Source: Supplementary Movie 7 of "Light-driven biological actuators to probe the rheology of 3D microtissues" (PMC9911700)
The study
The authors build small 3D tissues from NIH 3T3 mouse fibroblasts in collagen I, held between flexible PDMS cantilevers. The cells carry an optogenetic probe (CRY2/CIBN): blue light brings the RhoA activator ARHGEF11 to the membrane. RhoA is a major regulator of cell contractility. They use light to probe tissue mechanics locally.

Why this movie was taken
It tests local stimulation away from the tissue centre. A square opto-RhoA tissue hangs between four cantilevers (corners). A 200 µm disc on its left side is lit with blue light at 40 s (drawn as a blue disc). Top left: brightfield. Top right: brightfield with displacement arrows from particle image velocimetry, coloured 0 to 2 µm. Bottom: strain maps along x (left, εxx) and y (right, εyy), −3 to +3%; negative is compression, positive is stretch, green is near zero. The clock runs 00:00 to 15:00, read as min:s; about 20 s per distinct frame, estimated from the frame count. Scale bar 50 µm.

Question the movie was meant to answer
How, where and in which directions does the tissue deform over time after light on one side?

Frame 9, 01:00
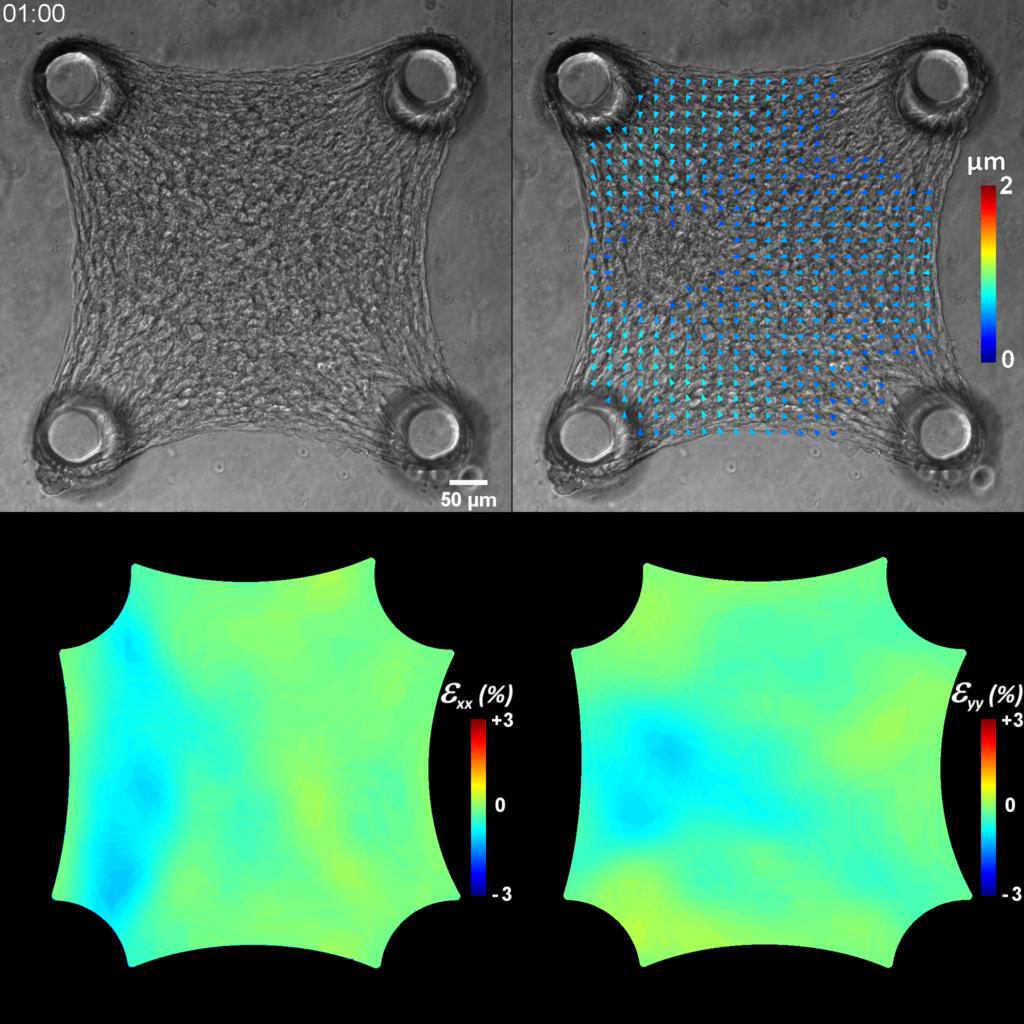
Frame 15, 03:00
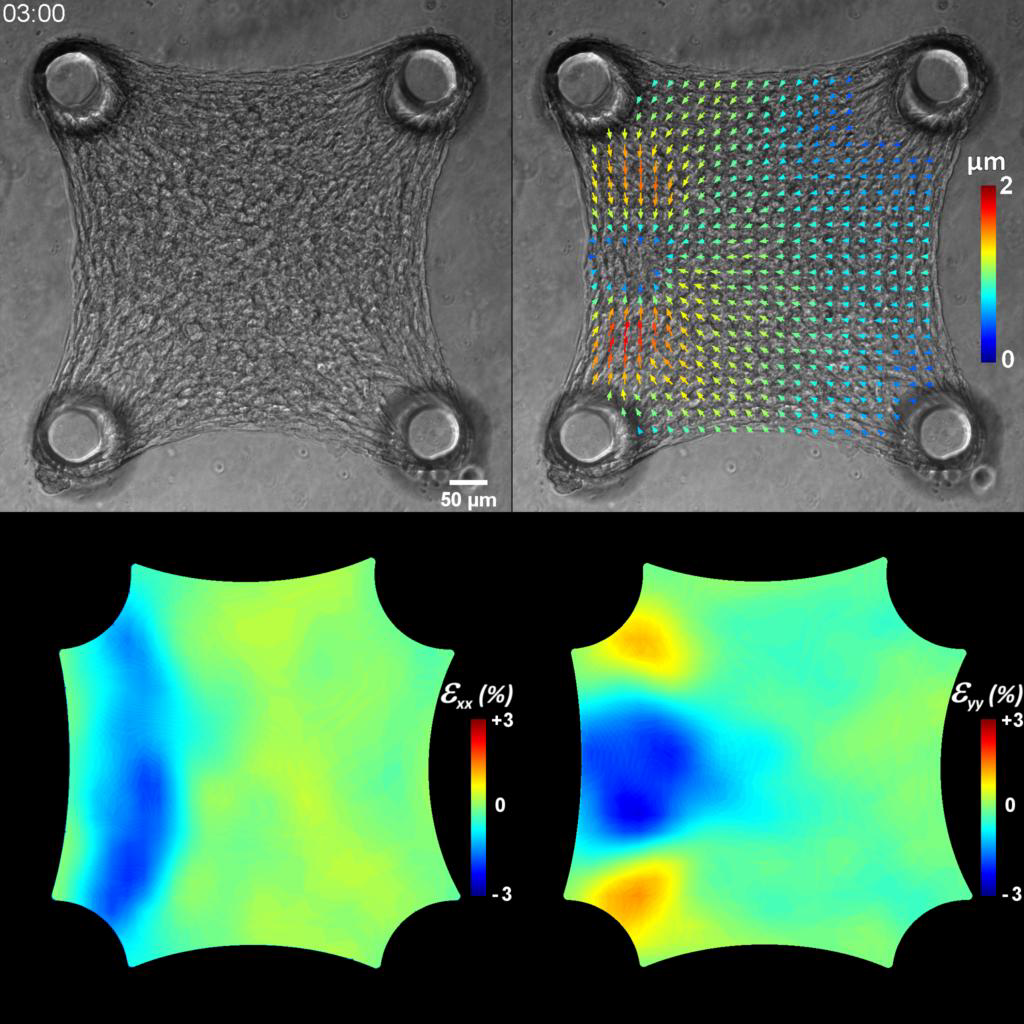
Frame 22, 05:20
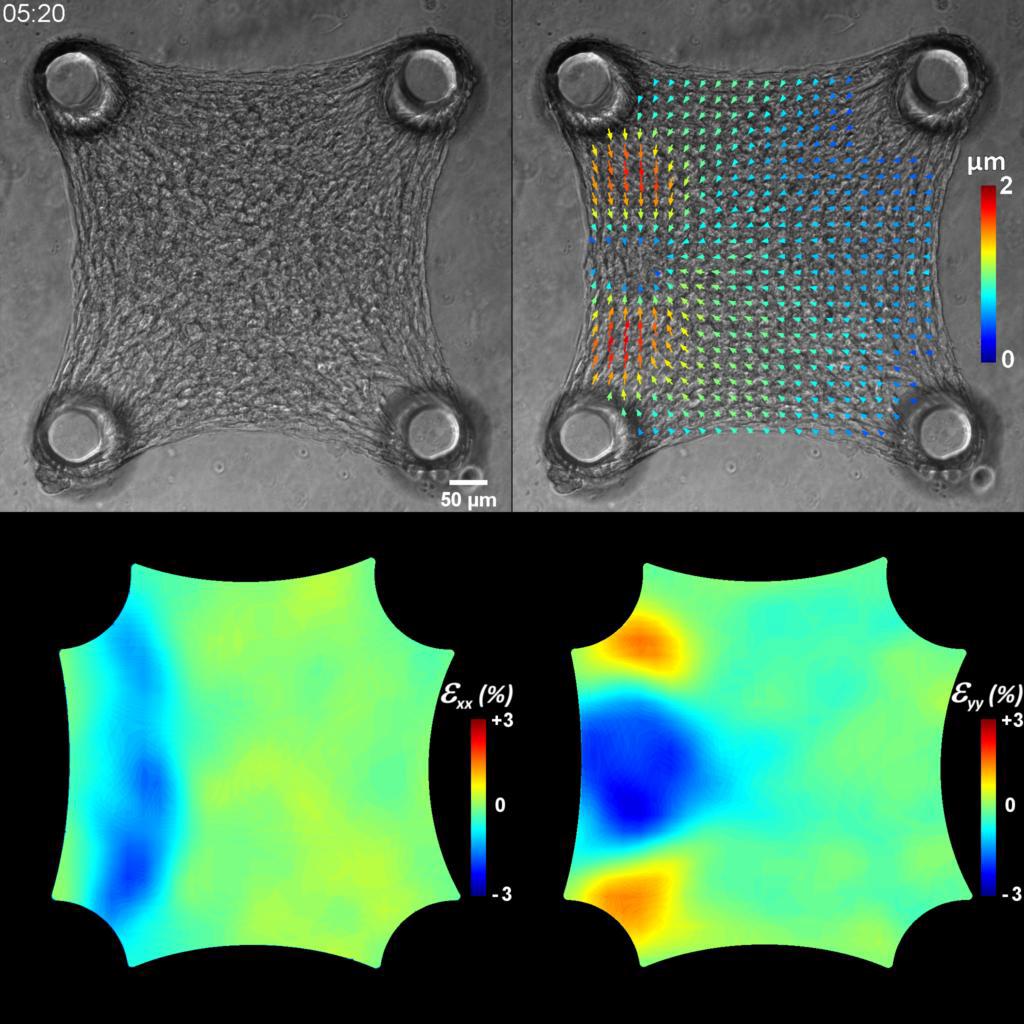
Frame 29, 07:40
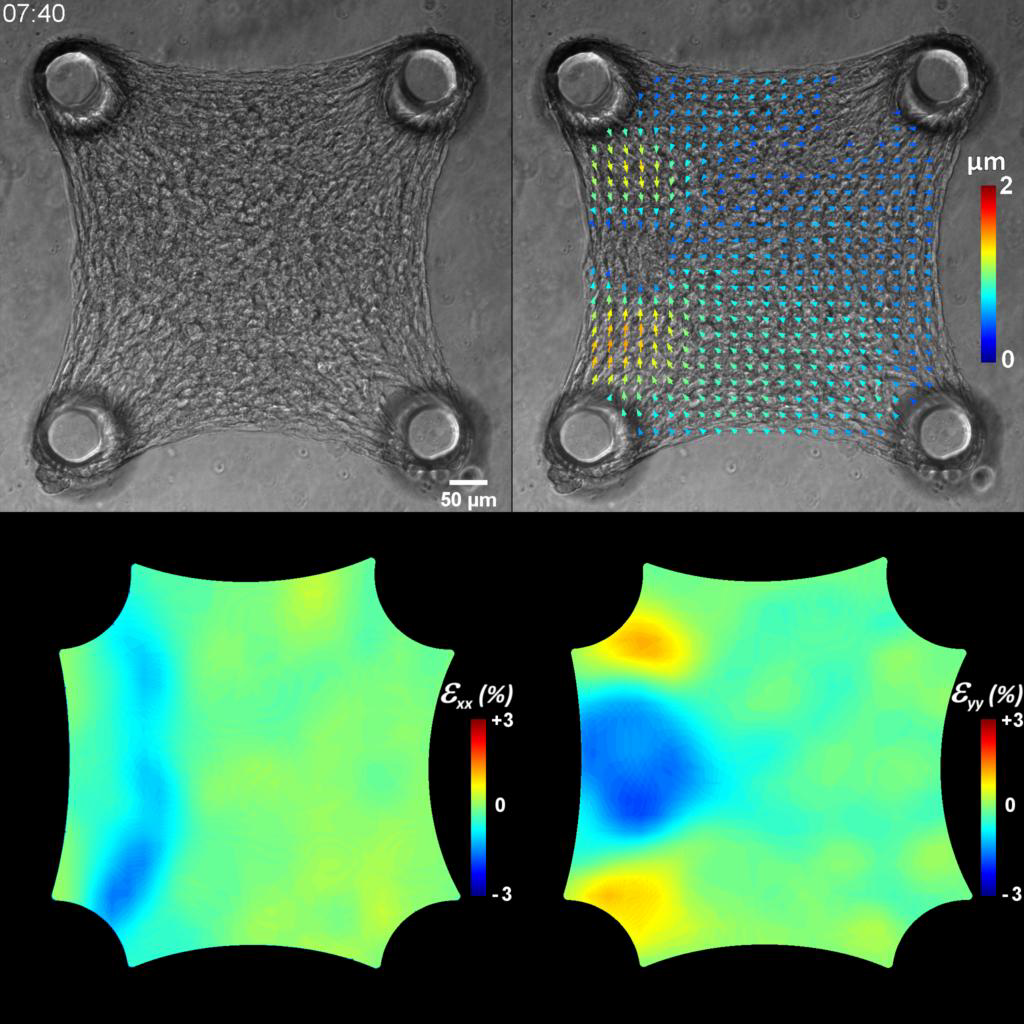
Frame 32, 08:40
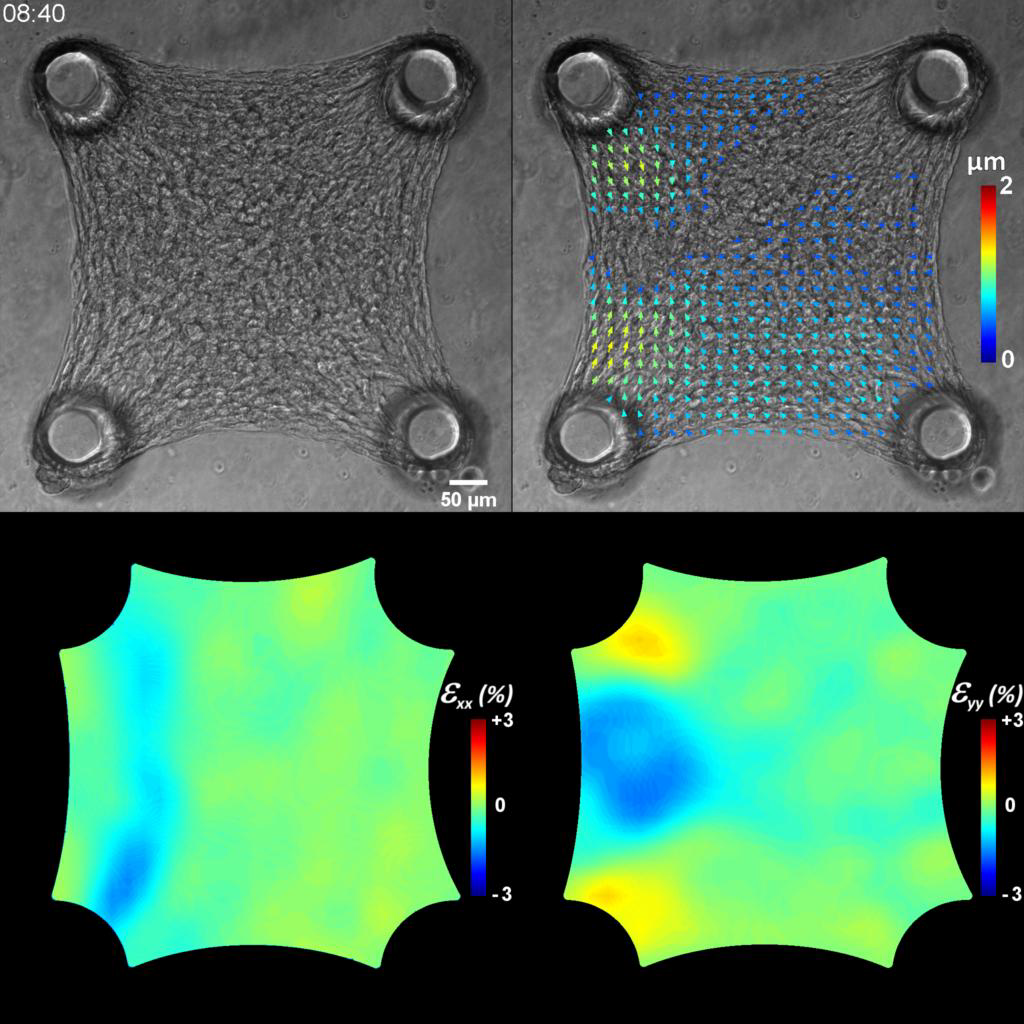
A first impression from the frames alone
Compression across the margin (εxx) extends into unlit tissue from the first post-light frame, and its strongest remnant lies outside the light. Seen: at 01:00 the εxx compression is already a post-to-post band, unlike the disc-centred εyy zone. Its deepest part comes to lie near the lower left post, outside the disc, and this focus is still visible at 15:00 when the lit zone is almost neutral. Known: a contracting patch in a passive uniform sheet usually stretches tissue pulled in series with it, and narrowing by a Poisson effect should follow that stretch. Here the band precedes appreciable y stretch in the flank. Inference: a tightened aligned margin could squeeze the flank, or scattered light or stretch signalling could activate cells there. The slow decay at one end suggests a local mechanical or signalling difference.

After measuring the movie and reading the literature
Squeezing reaches past the lit patch, post to post
In one movie of a small fibroblast tissue, lighting one edge made the whole edge between two posts narrow in the first new image (20 seconds later), including parts outside the drawn light that had not yet been noticeably stretched; why is untested.

What cannot be settled comes first: no movie shows RhoA activity or the delivered light, so the cause of squeezing in the unlit flank is untested, and no model I ran reproduced it fully.

What is seen holds in 1 of 1 edge-light movies and 2 of 2 flanks. At 01:00, the first new image after light, crosswise strain is -1.01% in a patch by the lower left post and -0.86% by the upper, both outside the disc, against a disc mean of -0.72%. Stretch along the edge there is only +0.09% and +0.05%. Tracking the clean brightfield with two window sizes gives the same band. Limits: averaged over each whole flank the compression is no stronger than in the disc, and near the peak the disc's deepest point matches the lower patch. Frames 4-8 are copies, so onset is unresolved.

The late remnant is weak. The lower focus is the most compressed spot at 15:00 but barely beyond the far-tissue extreme, and both flanks recover slowly. The same spot shifts during and between movies of what seems to be the same tissue.

The early squeeze is less surprising than proposed. A contracting patch compresses its surroundings circumferentially while stretching them radially. With central light, tissue 60 µm above and below the disc is also compressed crosswise with little stretch in the first frame. At 30 µm the pattern is less clean. Compression spills about 30 µm past a 20 µm stripe, though only about 10-15 µm past a 100 µm one.

A linear sheet on four posts with disc-only contraction fits the first frame poorly (R² 0.54); a contraction tail of about 60 µm raises this to 0.76, and at the peak about 20 µm is best. Against a shared spill: the central-light movie needs a tail of 19 µm at first and none later. Even the best patch fit ranks disc above flank, opposite to the patches measured. A nonlinear model with measured fibres was not run.

Inference: sheet mechanics, a margin soft in compression, and activation spreading slightly past the disc probably combine. Active contraction of unlit cells is possible but unlikely on this evidence; the nearest paper opened found it in epithelial doublets, mainly for the opposite orientation.

Fig. 5h of the source paper plots the band in the mean of 15 tissues, without the strong lower focus. The passages read quantify only the lit zone; a referee noted several possible causes of margin strain. New here is only the timing and the focus, in one tissue.

Verdict: a real band, already plotted, most likely ordinary mechanics plus local spread.

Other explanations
A. Unlit cells respond actively to the pull, about 15%. For: disc-only passive models underfit frame 9; shown in epithelial doublets. Against: the margin's fibres lie along the force path, the orientation in which that study saw the receiver relax; the response is already in the first frame. Untested here: no activity reporter.
B. Purely passive aligned margin with large Poisson-type narrowing, about 20%. For: apparent ratio at peak is 1.2-1.7 in the two flank patches; fibre alignment is shown in Fig. 5. Against: ratio above 10 at frame 9; aligned disc-only models reach only R² 0.54. A nonlinear model with measured fibre directions, the reader's own refuting test, was not run.
C. Out-of-plane motion or defocus by the posts read as strain, about 10%. For: deepest patch is beside a post; 2D brightfield cannot exclude it. Against: both ends, two windows, and the 15-tissue mean.
Other or unknown, about 5%.
Late remnant only: drift of the reference or local restlessness is at least as likely as a special decay. The same spot changed by +0.44/+0.36 within Movie 6 and by about -1.23/+1.14 between Movie 6 and Movie 7. The order of the movies is inferred only from image similarity (0.821 against 0.739), the gap is unknown, and a focus change may contribute.

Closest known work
PMC9911700 (source; opened): same experiment, Fig. 5h already displays the band. Left as new: only the timing (compression before stretch in the first frame) and the late focus, both from one tissue.
PMC10511242 (Ruppel et al., eLife 2023; opened by passages; overlapping authors): nearest other work. Optogenetic RhoA in one cell of an epithelial doublet; unlit cell's response not reproduced passively, modelled as active coupling; stray light fell to 6% over 10 µm and was excluded as cause. Same: local RhoA light and response of unlit cells. Differs: 2D epithelial cells and traction, not strain in a 3D fibroblast margin.
PMC5477492 and PMC9280074: abstract openings only, not opened; background.

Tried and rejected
PIV-window artefact: rejected, 2 of 2 windows reproduce band and focus. Stage drift: rejected, at most about 0.1 µm. Simple Poisson narrowing as sole cause at frame 9: not supported, flank εyy about zero. Early compression as peculiar to the margin: rejected, also in Movie 6 at 60 µm. One-ended slow decay: weakened, both ends are slow. A single wide contraction tail for both movies: not supported, Movie 6 prefers none or 19 µm. Script errors: checks and the second half of 20; a check stopped part-way. A check's minimum search and whole-map SDs were contaminated by the colour bar and discarded (its in-disc minima are unaffected). A check values are on the wrong scale (Movie 5 bar runs -8 to +2) and used only for widths.

